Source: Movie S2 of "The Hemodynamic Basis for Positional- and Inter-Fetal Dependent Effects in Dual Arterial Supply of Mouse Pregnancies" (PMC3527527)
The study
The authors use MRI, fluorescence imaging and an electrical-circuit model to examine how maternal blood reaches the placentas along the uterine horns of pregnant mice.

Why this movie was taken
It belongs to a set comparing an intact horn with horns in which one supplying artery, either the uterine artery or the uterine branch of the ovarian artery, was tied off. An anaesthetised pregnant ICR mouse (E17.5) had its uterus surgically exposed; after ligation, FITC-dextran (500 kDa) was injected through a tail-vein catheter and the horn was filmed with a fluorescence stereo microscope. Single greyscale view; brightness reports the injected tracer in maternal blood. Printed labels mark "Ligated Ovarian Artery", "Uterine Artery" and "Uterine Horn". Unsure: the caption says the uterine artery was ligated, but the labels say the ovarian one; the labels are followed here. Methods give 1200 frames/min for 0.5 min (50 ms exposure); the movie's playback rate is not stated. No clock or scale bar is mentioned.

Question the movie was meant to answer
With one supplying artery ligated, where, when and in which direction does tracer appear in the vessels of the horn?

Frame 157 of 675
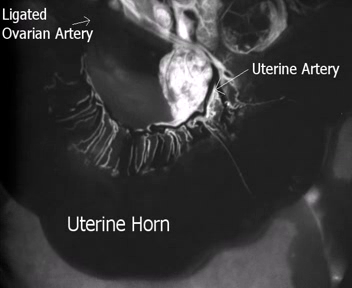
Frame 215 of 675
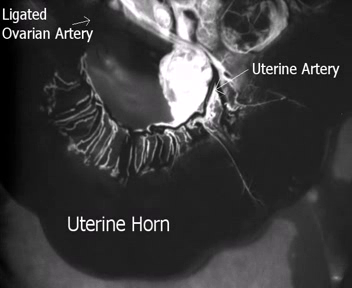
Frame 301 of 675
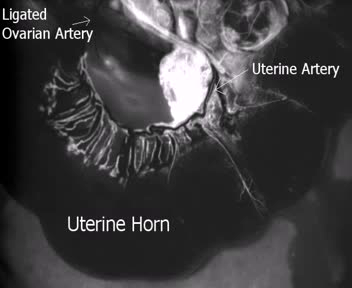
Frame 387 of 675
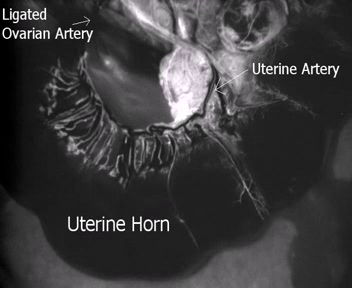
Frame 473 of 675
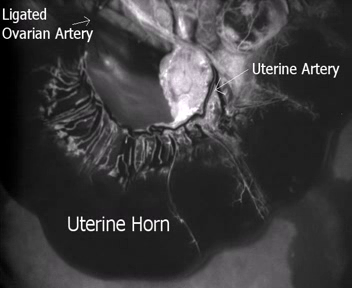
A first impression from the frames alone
A labelled streak stays separate from unlabelled blood inside the presumed vein. Seen: a thin grey streak grows within the dark band next to a small grey wedge, extends along the band, peaks at about frames 320-370, then fades and persists between dark margins. Established: venous tributaries can run side by side in laminar flow with little mixing. Inference: one tributary that drains quickly delivers tracer while most of the vein carries blood from slower beds. The lane positions would then report which bed drains where. A thin vessel overlying the vein, or a small arteriovenous connection at the wedge, could look the same.

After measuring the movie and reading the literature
Labelled and unlabelled blood share one uterine vein
In two of four large veins examined in pregnant mice, one vein in each of two animals, tracer-carrying blood appears to run as a narrow ribbon beside tracer-free blood with little mixing.

Depth imaging, a flow label and occlusion would settle this and cannot be run here; what follows rests on brightness in compressed video. Two of four large veins show the effect, one in each of two animals.

When tracer returns from the horn it does not fill the draining vein evenly. In the main movie the dark band beside the uterine artery is unlabelled at frame 117. Around frames 137-157 tracer appears at its right margin and grows upward as a streak. Half-rise is at frame 159 at y=99, 241 at y=91 and 291 at y=76; the peak moves from 299 to 433. This is away from the horn, opposite to and well after arterial filling, as venous return should be. One row, beside the printed arrow, is out of order. The streak stands 13-17 grey levels above its flanks at frames 301-429, against under 1 before, with noise of 2-3.

Glare is a poor explanation: spill from bright tissue would be strongest at the edges, which are darker. The same score is near zero in the Movie S3 vein, the S1 uterine vein after filling and the narrow upstream segment here. The streak does correlate partly with tissue brightness (R2 0.50-0.83).

The best evidence that the streak lies inside the lumen is what happens where dark blood joins. In Movie S1, an intact horn, the labelled lane runs 0.25-0.5 px from the left wall; past a dark tributary entering on that side it runs 2.25-2.5 px away, at both times measured. In the main movie the streak likewise moves from 0.25-0.75 to 2.5-3.0 px off the right edge where a dark branch joins, though the printed arrow touches that edge. A vessel merely lying on the vein need not move so. Against this, S1 arrival times are not monotonic.

Corrections to the first reader: the wedge is on the opposite side behind a dark lane, so it is not shown to be the feeder; the peak travels; and by the end only the right dark lane remains. Ligation is not required.

Unmixed streaming from tributaries with different transit times is therefore best supported, about 85%. Which beds feed which lanes is untested.

The paper treats veins as a sink and discusses arteries; its stills precede the streak. The nearest opened paper reviews portal streamline flow, argued over since 1901. What remains new is the uterine and ovarian site and seeing the lanes directly. It is known physics in a new place, of moderate interest.

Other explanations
1. Separate thin venule on the vein wall: about 9%. FOR: no depth data, 2-3 px wide, abrupt start in S1 at y about 118. AGAINST: shift off the wall where dark blood enters.

2. Overlying arteriole or arteriovenous connection at the wedge: about 3%. FOR: Fig 1A shows a bright thin vessel along a broad grey one. AGAINST: fills 100+ frames after the arteries, opposite direction; dark lane between wedge and streak.

3. Glare from saturated tissue: about 2%. AGAINST: flanks darker than centre; right-tissue coefficient negative at every row and peak 100-200 frames after the left tissue; ridge score 0.0-0.2 in the S3 vein, 0.1-0.4 in the S1 uterine vein after frame 300, 0 in the narrow upstream band here. FOR: partial correlation, and glare explains the early rise of the right lane (peak frame about 181-187).

4. Drift, focus, compression: about 1%. AGAINST: registration leaves it unchanged and it travels.

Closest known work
NEAREST, opened by keyword: PMC11639830, a review of portal-vein 'streamline flow', incomplete mixing of tributary streams since India-ink work in dogs in 1901, still disputed. Same: tributary blood keeping to its own side of a vein. Differs: portal vein, judged from where ink or metastases land; no lanes filmed; no uterus. Left as new: the site, and lanes directly seen over time, in two veins.

PMC4218721 (opened by keyword): rat retinal fluorescein dynamics; no laminar lanes in passages returned.

PMC3561179 (opened by keyword): fast and slow maternal flow regions within the mouse placenta; no draining veins.

PMC5517621 (not opened, abstract): confluent microfluidic streams stay parallel.

Untested lead from memory: the laminar venous phase of retinal angiograms. Ten searches found no report in uterine or ovarian veins.

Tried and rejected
- Glare: two-sided regression and identical ridge score on control segments.
- Arteriole: arrival and direction.
- Wedge as source: row profiles show a dark lane between.
- Drift or splices: none.
- Ligation as cause: not needed, as lanes occur in the unligated S1.
- Several-pixel displacement in the main movie as independent proof: downgraded, since the printed arrow touches the edge used.
- Absolute speed: not attempted; playback rate and scale unknown.
- One S1 uterine row scored 20.1 at frames 81-99, before filling; no such row later, maximum 3.8.
- In S1 one normal (y=90) crosses the tributary mouth, so its wall distance is meaningless and was left out.

